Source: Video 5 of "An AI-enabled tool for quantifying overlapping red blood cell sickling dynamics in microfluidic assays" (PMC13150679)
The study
The authors build an image-analysis pipeline (a trained segmentation network plus watershed splitting of touching cells) to count healthy and sickled red blood cells in microfluidic videos, and compare it with manual counting.

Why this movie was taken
It is one of a pair comparing washed red cells from a homozygous sickle cell disease patient (HbS 85.4%) at 0% or 100% haemoglobin modification by the drug osivelotor; this is probably the 100% sample (1:1 drug to haemoglobin, 1 h). Cells lie in a two-layer PDMS device at 25 °C; gas with 2% O2 and 5% CO2, balance N2, is introduced in the upper channel to induce hypoxia. Single-panel brightfield, no fluorescent marker, 60× oil objective, recorded at 4 frames per s; the paper analyses 0 to 120 s, but no clock is printed and the file's timing is not stated. The scale bar at lower left has no legible value.

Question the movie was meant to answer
Does red cell shape change during hypoxia with the drug present, in which cells, and when?

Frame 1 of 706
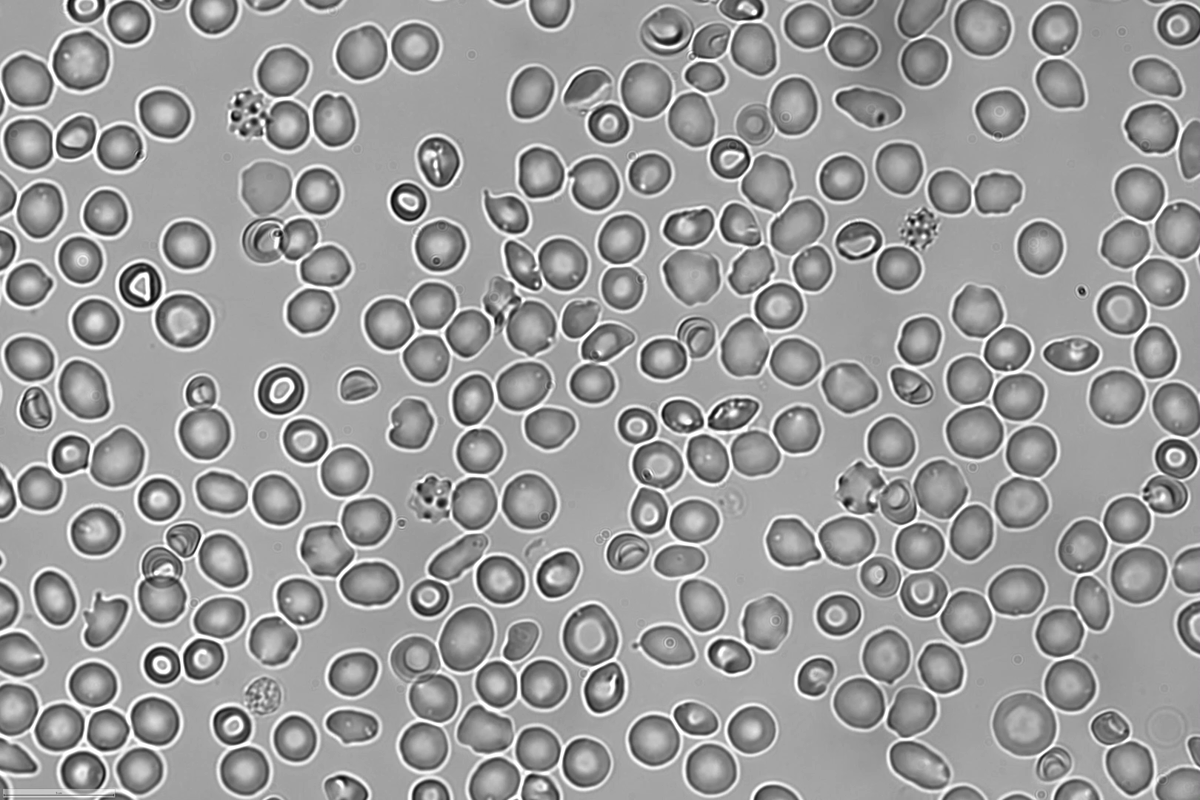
These red cells are membrane sacs packed with haemoglobin, here mostly HbS. In HbS, a valine replaces a glutamate on the β chain. When oxygen leaves, haemoglobin shifts to its T state, that valine docks onto a neighbouring molecule, and after a concentration-dependent delay stiff fibres grow that can push the membrane into sickle, holly-leaf or spiky forms. Osivelotor, known from other work to bind the α chains and hold haemoglobin in the oxygenated R state, should leave too little T-state HbS to polymerise. The experiment lowers oxygen to test that protection. The file is listed as the fully drug-bound sample, but that label is inferred, so the cells' own behaviour has to test it.

At the start, most cells are smooth, round or oval discs, some flattened where they touch neighbours, so there is no sign of widespread sickling. The patient's disease still shows in their variety: small, strongly refracting cells with bright centres, folded or cup-like cells, a few elongated or pointed cells, and a horned, notched cell that suggests fragmentation or membrane loss. Several knobbly cells look crenated, which could reflect membrane damage or washing rather than polymer. These odd shapes are the baseline; probably some are permanently deformed, and only new changes would indicate sickling. Brightfield cannot report oxygen, so how far deoxygenation has gone is unknown.

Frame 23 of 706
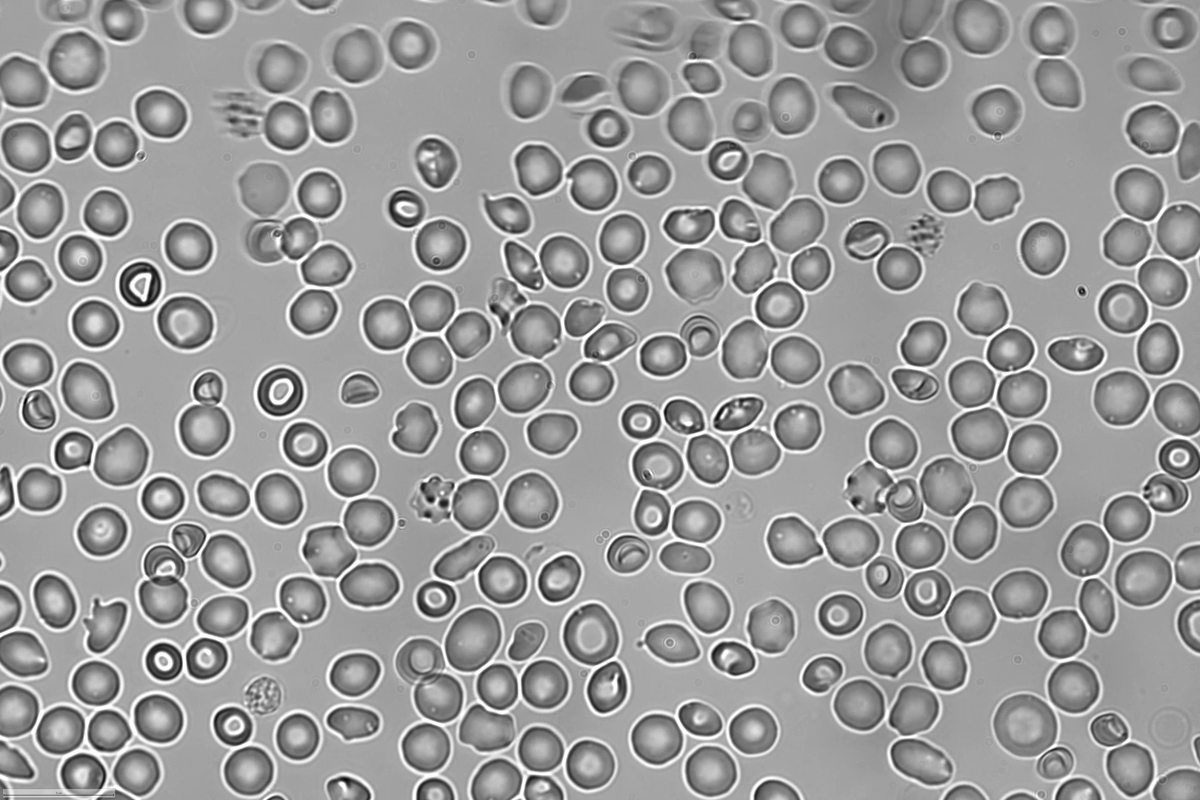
The cells keep their shapes over this interval: the round and oval discs stay smooth, while the folded, horned and crenated cells seen at the start remain recognisable, with no new spikes or sickle forms. A few small cup-like cells present a slightly different profile, probably because they rock or turn on the surface rather than because fibres are deforming them.

The smearing of cells toward the upper edge, including one crenated cell whose knobs turn into streaks, appears only in the latest frame and is motion blur, not membrane remodelling. A jolt or pressure pulse, perhaps from the gas supply, could cause it, but the movie cannot identify the source.

The lack of sickling does not yet demonstrate protection by osivelotor. Oxygen must first leave the chamber and then the haemoglobin, and even unprotected HbS has a delay before fibres grow, so untreated cells might look the same this early.

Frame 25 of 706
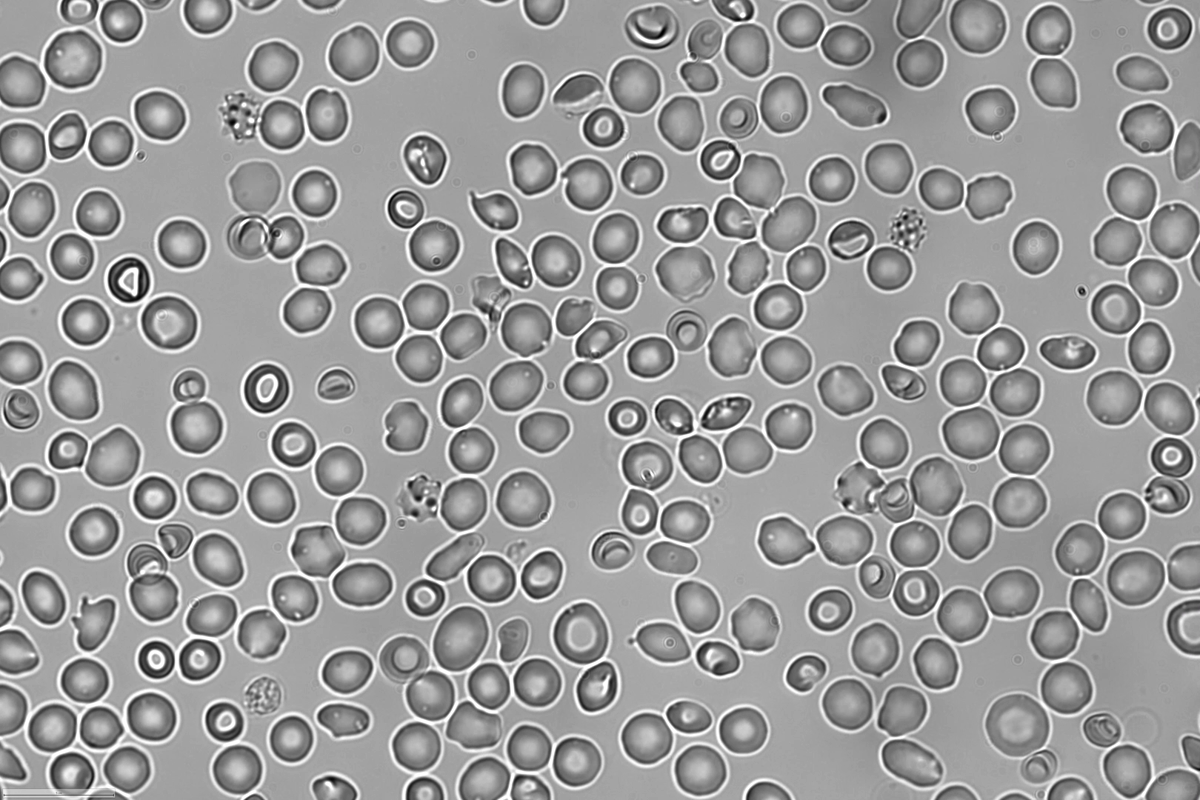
The cells are being nudged by a brief movement of the fluid or device, and none shows new deformation from HbS polymer. Most discs shift together by only a small amount. Several small, cup-like cells travel about twice as far and turn as they go: one that looked like a half-dome now shows a rounded face with a fold, and another changes from a narrow cup to a nearly circular outline. They are probably resting loosely on the floor, so weak flow can roll them. This supports the earlier view that their changing profiles reflect orientation.

The cells that were smeared are sharp again, and the crenated one has its knobs back, so its membrane had not remodelled. The horned cell keeps its horns and notch while moving, and the smooth discs keep their edges. With so little time elapsed and oxygen unmeasured, this still says nothing about protection by osivelotor.

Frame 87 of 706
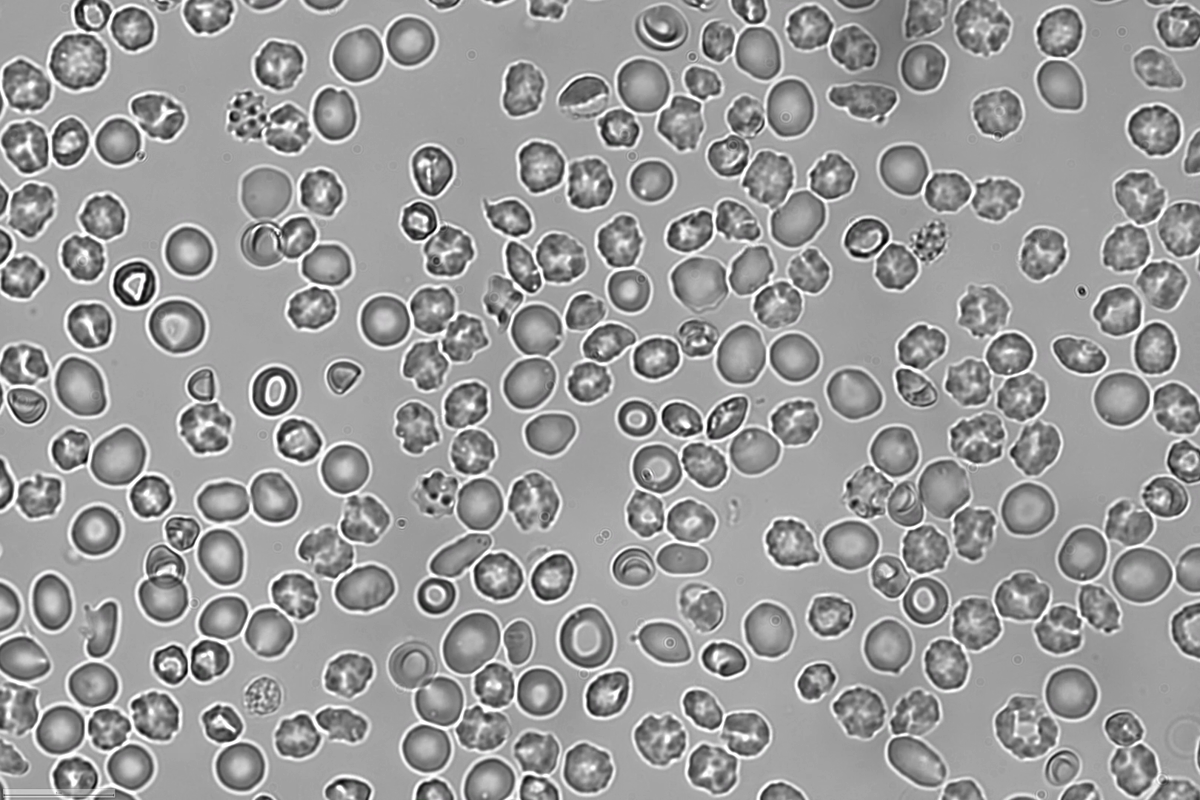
HbS is now polymerising in many cells at once, so enough oxygen has left to end their delay times. The first discs turn mottled about a third of the way through this interval, some 20 frames after the jolt. Roughly three in ten of the smooth discs have switched two-thirds of the way through, and nearly two-thirds have scalloped edges and mottled interiors by its end. Each cell converts abruptly, typically within four to eight frames, after a wait several times longer. That fits nucleation: a long delay, then explosive fibre growth. In other work, rapid deoxygenation seeds many fibre domains per cell, giving such granular or holly-leaf forms rather than long sickles.

Smooth and scalloped cells lie side by side, and conversion times show no clear gradient across the field, so local gas explains little of the spread. Broad, pale discs tend to wait longest, probably because their HbS is more dilute or they hold more HbF. A few gently angular cells became rounder instead, perhaps because CO2 acidified the medium and swelled them.

Such fast, widespread conversion is hard to reconcile with full protection. In the paired movie only about one smooth disc in forty has changed by the same frame, so this is more likely the untreated sample.

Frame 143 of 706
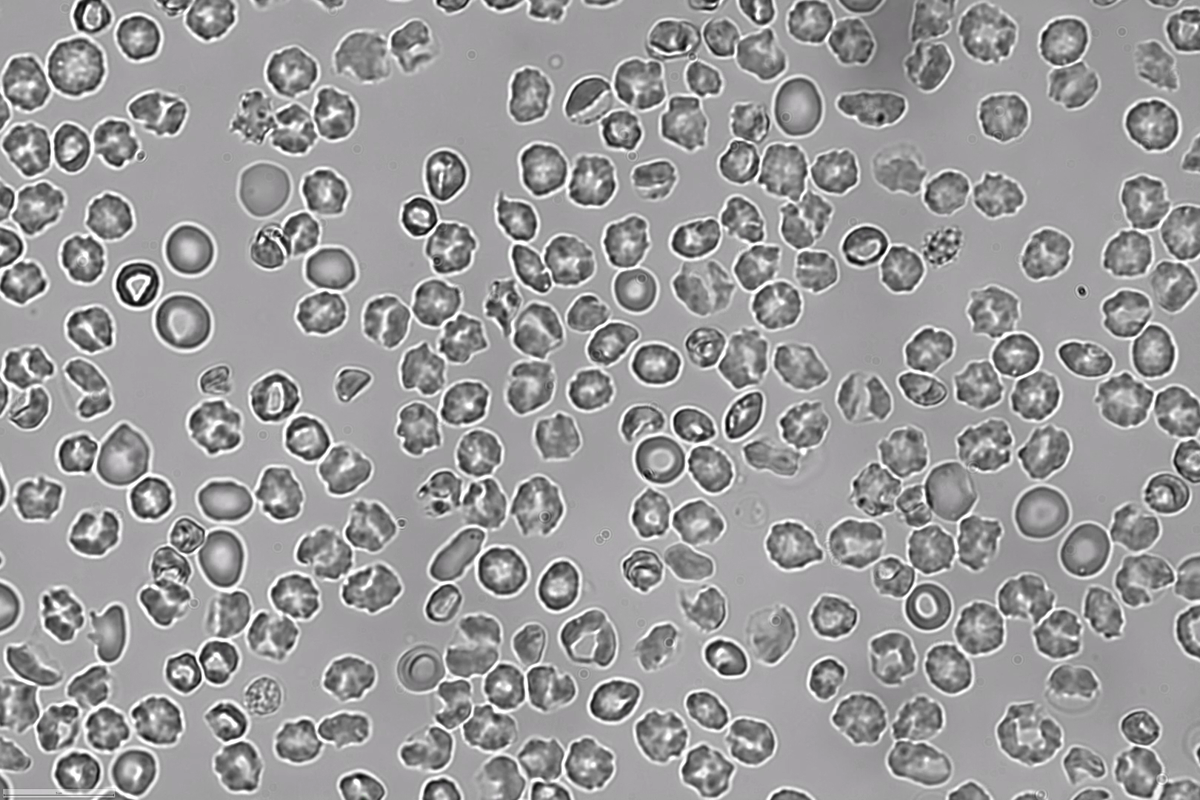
HbS polymerisation now reaches most of the holdouts, leaving perhaps one cell in ten smooth. Their resistance was therefore mostly a longer delay: in other work, delay time rises steeply as intracellular HbS concentration falls, so a modest spread among cells would stagger their conversion. Conversions are frequent through the first two-thirds of the interval, then become rare, probably because few susceptible cells remain.

The late converters look different. Several broad, pale discs fold into a few large facets or lobes, and one near the edge of the field becomes a crescent with a faint fringe. Slower nucleation probably starts fewer fibre domains, each growing larger. Cells that scalloped earlier keep their forms, and one large disc is only now drawing out a point.

The remaining smooth discs may be rich in HbF or, if the patient was transfused, donor HbA cells. Near-complete conversion further strengthens doubt that this is the fully modified sample.

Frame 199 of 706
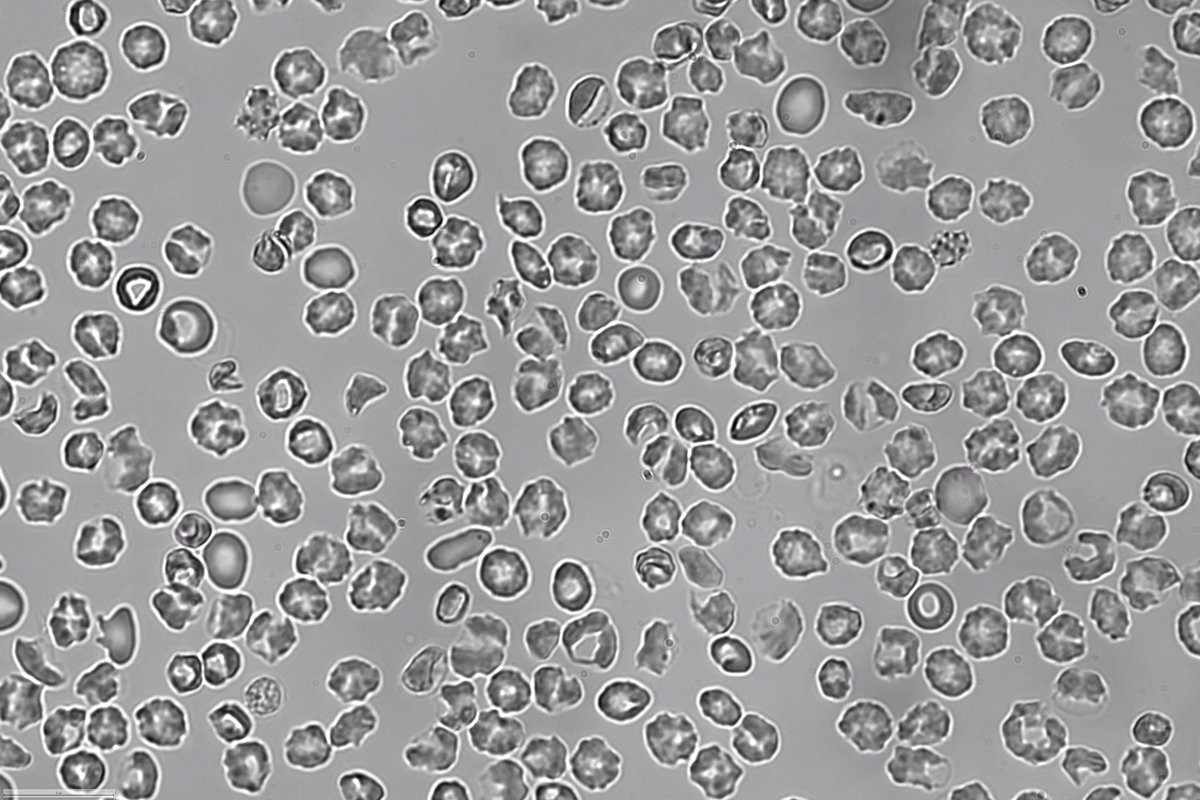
HbS is still polymerising in a few holdouts, so the last phase is a slow trickle of cells whose delays are ending. The broad disc that had begun to draw out a point breaks into a ragged, multi-pointed cell within the first dozen or so frames. In the same first half, two neighbouring discs change almost together, one folding into facets and the other curling into a deeply notched crescent, and a third disc folds nearby. In the last twenty or so frames another disc folds across its middle. The large disc beside it keeps its round outline, although its central dimple slides to one side, which could be tilt or the first sign of a gel forming off-centre. Neighbours sharing the same local gas behave differently, so they probably differ in HbS concentration or HbF content.

These conversions correct part of the earlier guess: several apparent resisters contained enough polymerisable HbS and were merely late. About one cell in twenty is still smooth, and these remain better candidates for HbF-rich or donor cells. The notched, horned cell also keeps an even interior, supporting a pre-existing membrane deformity rather than new polymer. Already converted cells largely hold their shapes, as expected while oxygen stays low enough to maintain the fibres.

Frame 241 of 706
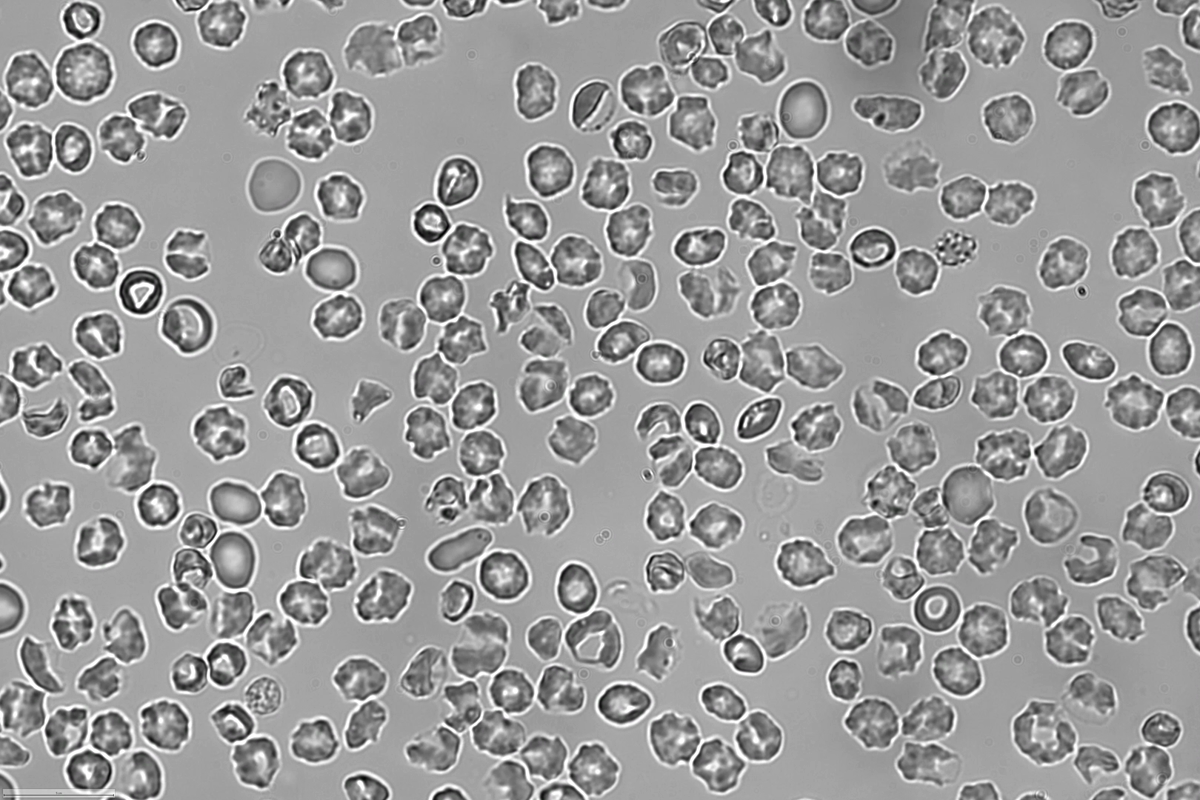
HbS polymerisation is nearly exhausted as a visible process: two clear new conversions occur here, with a third building slowly, against about five in the preceding interval. A smooth round disc near the middle of the field curls into a notched crescent in roughly the first half. The horned cell keeps its even interior until close to the end, then starts to turn serrated and mottled. Its horns did predate the hypoxia, but I was wrong to set it apart from polymerisation; the same cell evidently held polymerisable HbS with a long delay. Meanwhile the large disc whose dimple had slid aside becomes lopsided, its contents dense on one side and paler on the other. That probably marks a gel growing from very few nuclei, over tens of frames rather than a handful.

The few remaining smooth cells sit among sickled neighbours and look unchanged, so low HbS concentration, HbF or donor HbA remain likely explanations, though lateness alone is still possible. Cells sickled earlier keep their scallops and facets, consistent with fibres locked in a stiff gel. A few small fragments and cup-like cells show altered profiles, probably from turning in the slow drift rather than from new polymer.

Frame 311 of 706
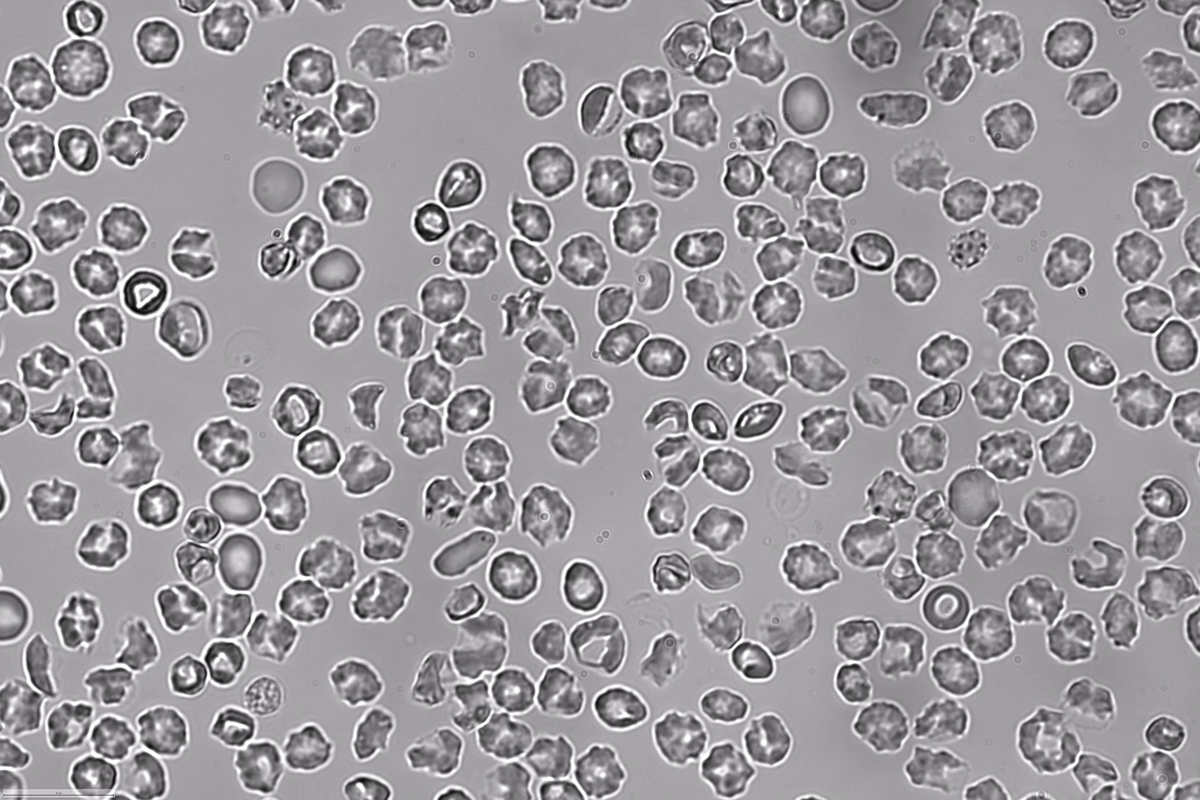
HbS polymerisation has reached a near-plateau: I see no smooth disc begin to convert, although this interval is longer than the last one. The exception is the large lopsided disc, which goes on changing slowly: its outline gains corners and streaks and bright patches spread inside it. A progressive change over so many frames, without reversal, argues for slow growth of polymer from few nuclei rather than tilt. The horned cell also finishes its change into a ragged form. The broad, even-toned cells, including the two touching ovals and the elongated smooth one, keep their outlines while their sickled neighbours stay scalloped. HbF, donor HbA or low HbS concentration remain the likely reasons, and the movie cannot separate them.

The other changes are mostly in small, loose cells. A pointed triangular cell swings between broader and narrower profiles before showing a crescent, and a curled fragment comes to look squarish. The triangular cell's back-and-forth argues for rocking rather than fibre growth; the fragment probably just turned over. Sickled cells do not relax, as expected if oxygen stays low and the gel has stiffened.

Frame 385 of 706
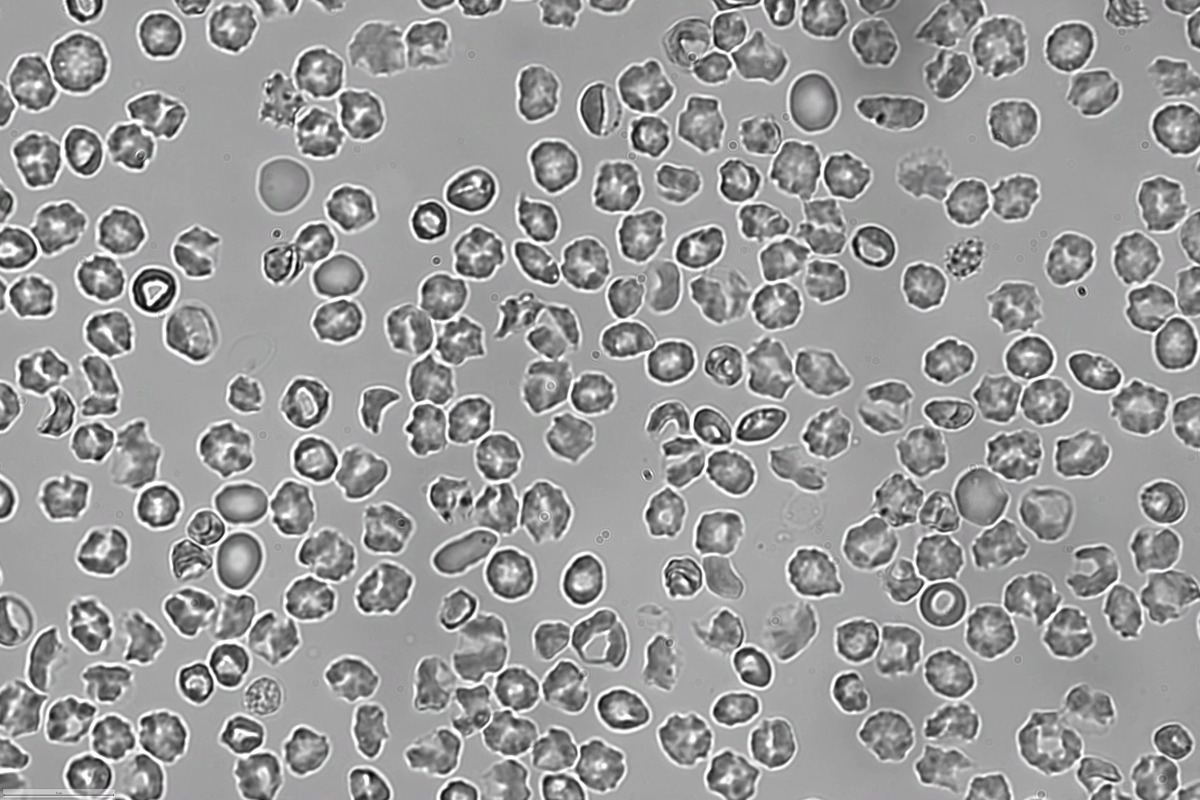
HbS polymerisation has slowed to rare, isolated events but has not stopped: one smooth disc at the edge of the field keeps an even interior for the first part of the interval, then over the last thirty to forty frames its haemoglobin draws toward one side. A soft pale band appears first, then sharpens into a boundary between a dense, mottled mass and a pale, nearly empty part of the same cell. The steady progress makes a true conversion far likelier than a tilt. It also takes several times longer than the abrupt early conversions, which fits a cell with few nuclei and little supersaturation, so a long delay goes with slow growth. I had leaned too far toward a finished process.

The other broad, even-toned cells, including the two touching ovals and the elongated one, remain smooth, so HbF, donor HbA or dilute HbS still fit them. Sickled cells keep their scallops and facets, with no sign of fibres melting. Small cells, including the triangular one that again shows a crescent, keep changing profile as the field drifts back and forth, and some neighbours separate, so many probably rest loosely and rock.

